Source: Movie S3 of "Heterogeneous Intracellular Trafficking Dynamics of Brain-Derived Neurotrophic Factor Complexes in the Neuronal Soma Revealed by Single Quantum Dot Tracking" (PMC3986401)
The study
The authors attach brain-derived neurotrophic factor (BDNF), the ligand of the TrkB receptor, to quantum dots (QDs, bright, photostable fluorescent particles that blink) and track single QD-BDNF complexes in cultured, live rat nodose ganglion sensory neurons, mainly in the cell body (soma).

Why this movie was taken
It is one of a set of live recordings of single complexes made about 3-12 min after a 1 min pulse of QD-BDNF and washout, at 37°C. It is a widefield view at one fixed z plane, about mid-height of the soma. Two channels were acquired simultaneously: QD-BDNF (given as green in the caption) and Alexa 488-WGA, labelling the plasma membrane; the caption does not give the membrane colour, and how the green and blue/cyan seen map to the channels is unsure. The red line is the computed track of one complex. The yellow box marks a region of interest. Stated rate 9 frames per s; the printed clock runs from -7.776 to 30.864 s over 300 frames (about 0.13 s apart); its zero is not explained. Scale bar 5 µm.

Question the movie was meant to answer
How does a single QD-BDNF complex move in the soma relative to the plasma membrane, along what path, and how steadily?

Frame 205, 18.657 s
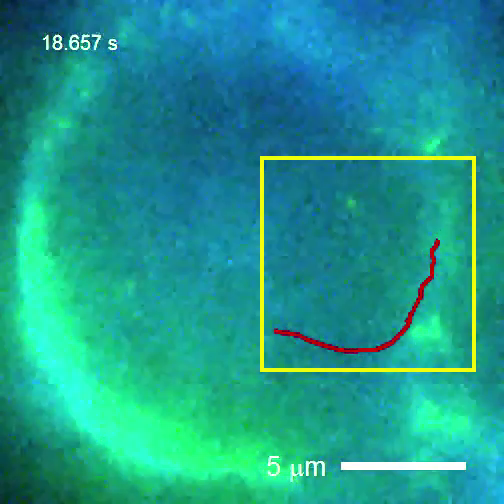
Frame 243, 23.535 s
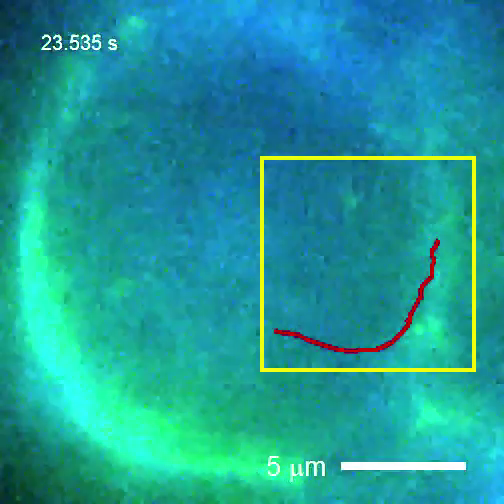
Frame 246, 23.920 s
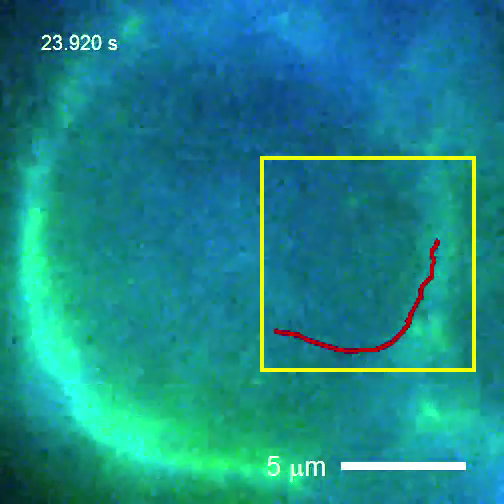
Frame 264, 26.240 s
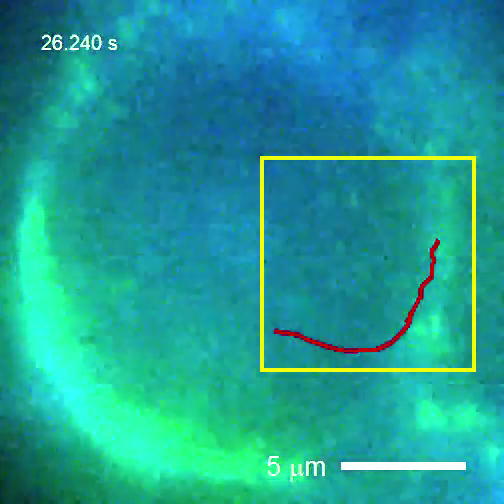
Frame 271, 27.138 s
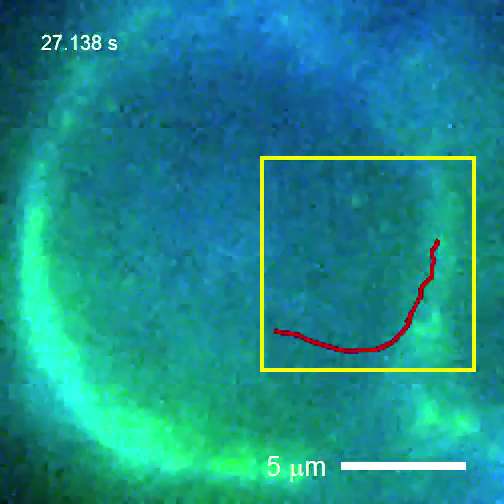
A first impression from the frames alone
A complex waits at the membrane, runs inward, then partly returns and rests. Seen: a spot rests at the inner edge of the WGA band until 20.324 s, moves inward about 1.8 µm by 22.77 s, pauses, then creeps back roughly 0.7-0.9 µm at about 0.3 µm/s and holds beneath the membrane. It can be followed almost frame by frame. Inference: this may capture motor pickup soon after uptake, followed by elastic recoil or an opposing motor. The computed track does not include it. The instant of endocytosis is not resolved.

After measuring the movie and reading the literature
A growth-factor dot runs inward, backs up, restarts
In one nerve cell, one glowing dot carrying a growth factor sits under the cell's edge, runs about 2 micrometres inward, creeps halfway back along nearly the same line, rests about four seconds and starts inward again; opposing motors are the likely but untested cause.

This is one dot in one cell, and its cause was not tested: the movie carries no label for microtubules, motors or endosomes, and no drug or surface quencher. What can be checked, the motion, holds up, and it has a further chapter.

On the upper-left flank, away from the complex the authors tracked, a green dot sits on the inner shoulder of the WGA-stained edge. For at least 2.3 s it stays within about 0.07 µm per axis, far less than free membrane diffusion at the authors' rate would allow. It was already held, in a pit or a carrier; earlier frames are too crowded to say for how long.

At about 20.2 s it leaves and runs 1.86 µm inward at 0.92 µm/s while its start site dims. After a turn of perhaps 0.3 s, hardly a pause, it returns 0.95 µm at 0.29 µm/s and rests about four seconds, 1.1 µm inside its start. In the last second, beyond the reader's range, it moves inward again. That restart is dim, with four of eight frames near noise, but averaged images show the peak shifting from 1.3 to 1.8 µm, and none of 600 trial tracks in empty cytoplasm matched it. Run, return and rest form one kymograph trace; stationary dots elsewhere moved no more than 0.14 µm.

The return keeps to the outgoing line: mean offset 0.009 µm, scatter 0.06 µm. The restart lies 0.057±0.026 µm to one side, so 'same track' is firmer for the return; late drift of up to 0.06 µm blurs this. Recoil of a stretched tether fits poorly: constant speed beats exponential decay (0 of 100 bootstrap sets), and the restart needs new force. I infer opposing motors on one endosome, about 70%. Against it stand the slow return, unlike reconstituted motors, and a sliding local microtubule that I could not test. 'Soon after uptake' is also untested: about 46% of complexes are already inside at 5 min.

None of four other movies shows the sequence, though two were decoded sparsely and one shows only membrane. The paper does not report it: Figure 5D and the caption use this cell only for the far-side track, and Figures 3, 4, 6 and S1 do not show it.

Reversing endosomes are well known. Rab5 endosomes do it occasionally, and QD-BDNF in axons rarely. What is left as new is one clear example for BDNF just beneath a sensory soma's membrane. Raw frames with a tubulin label would decide between motors and a moving track.

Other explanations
Elastic recoil of a tether or bent microtubule, about 10%. For: returns on the same line, more slowly. Against: constant speed between plateaus fits better than an exponential (SSE 0.327 vs 0.415, AIC difference 12; 0 of 100 block-bootstrap sets simulated from the exponential matched the difference); it stops 1.1 µm short and then restarts. Recoil under load need not be exponential.
Carriage by a moving organelle, local microtubule or flow, about 12%. Against: stationary dots moved ≤0.14 µm and the WGA band profile kept its place. Those dots are not in the lane, so a local sliding microtubule is untested.
Different dots in wait, run and return, about 5%. Run, return and rest are one trace. The wait-to-run link is weaker because other dots lie 0.3-0.4 µm away in the band, but frames 217-223 join smoothly and the start site dims.
A dot on the upper or lower surface seen in projection, about 3%. Against: directed, low-spread motion. It dims inward (25-33 to 12) and is brighter at rest (19), so depth changes are possible.
Codec or overlay artefact, <1%.

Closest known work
Nearest opened: PMC3167862 (matching passages). GFP-Rab5 early endosomes in HeLaM and RPE cells move towards and away from the centre and occasionally reverse; dynein drives most long inward runs. Same kind of motion; different cells and cargo.
PMC9008462 (matching passages): QD-BDNF in axons, mostly retrograde at 1.0±0.4 µm/s, two temporary reversals, back-and-forth in 4 of 400. Same cargo; axon, not soma.
PMC10662051 (matching passages): vesicles with purified dynein-dynactin and kinesin-3 run, pause and reverse; no slowing during runs, unlike the slow return here.
PMC3986401 (source, opened): same complexes and cells; inward stop-and-go, not this event.
PMC9845747 and PMC3447934: search openings only, not opened (review of bidirectional endosomes; QD-EGF tracking).
Left as new: one resolved example, for BDNF, just under a sensory soma's membrane, of return along nearly the outgoing line followed by restart.

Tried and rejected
First guess at the site was wrong: two flickering dots at (117,291) and (128,283), about 0.55 µm apart, could fake a jump but are not the event. Dots on the upper-right flank near (378,129) and (430,146) are stationary or stay in the membrane region. Linking without background subtraction failed: red-line and membrane chains, and 16 tracks after shuffling. The background-subtracted link also returned 12 other tracks, many along the membrane or overlay, so the link alone is not proof; the kymograph and re-tracking are. Positive control: the complex ahead of the red line was detected at frames 64-72, contrast 16-33 against 5-6 mostly before it. Drift: left flank shifted up to 1.5 px (0.06 µm) late in the movie by registration, as large as the restart's sideways offset but far below the 0.95 and 1.86 µm moves. No repeated frames. Brightness as a depth cue is confounded by the bright band and compression.

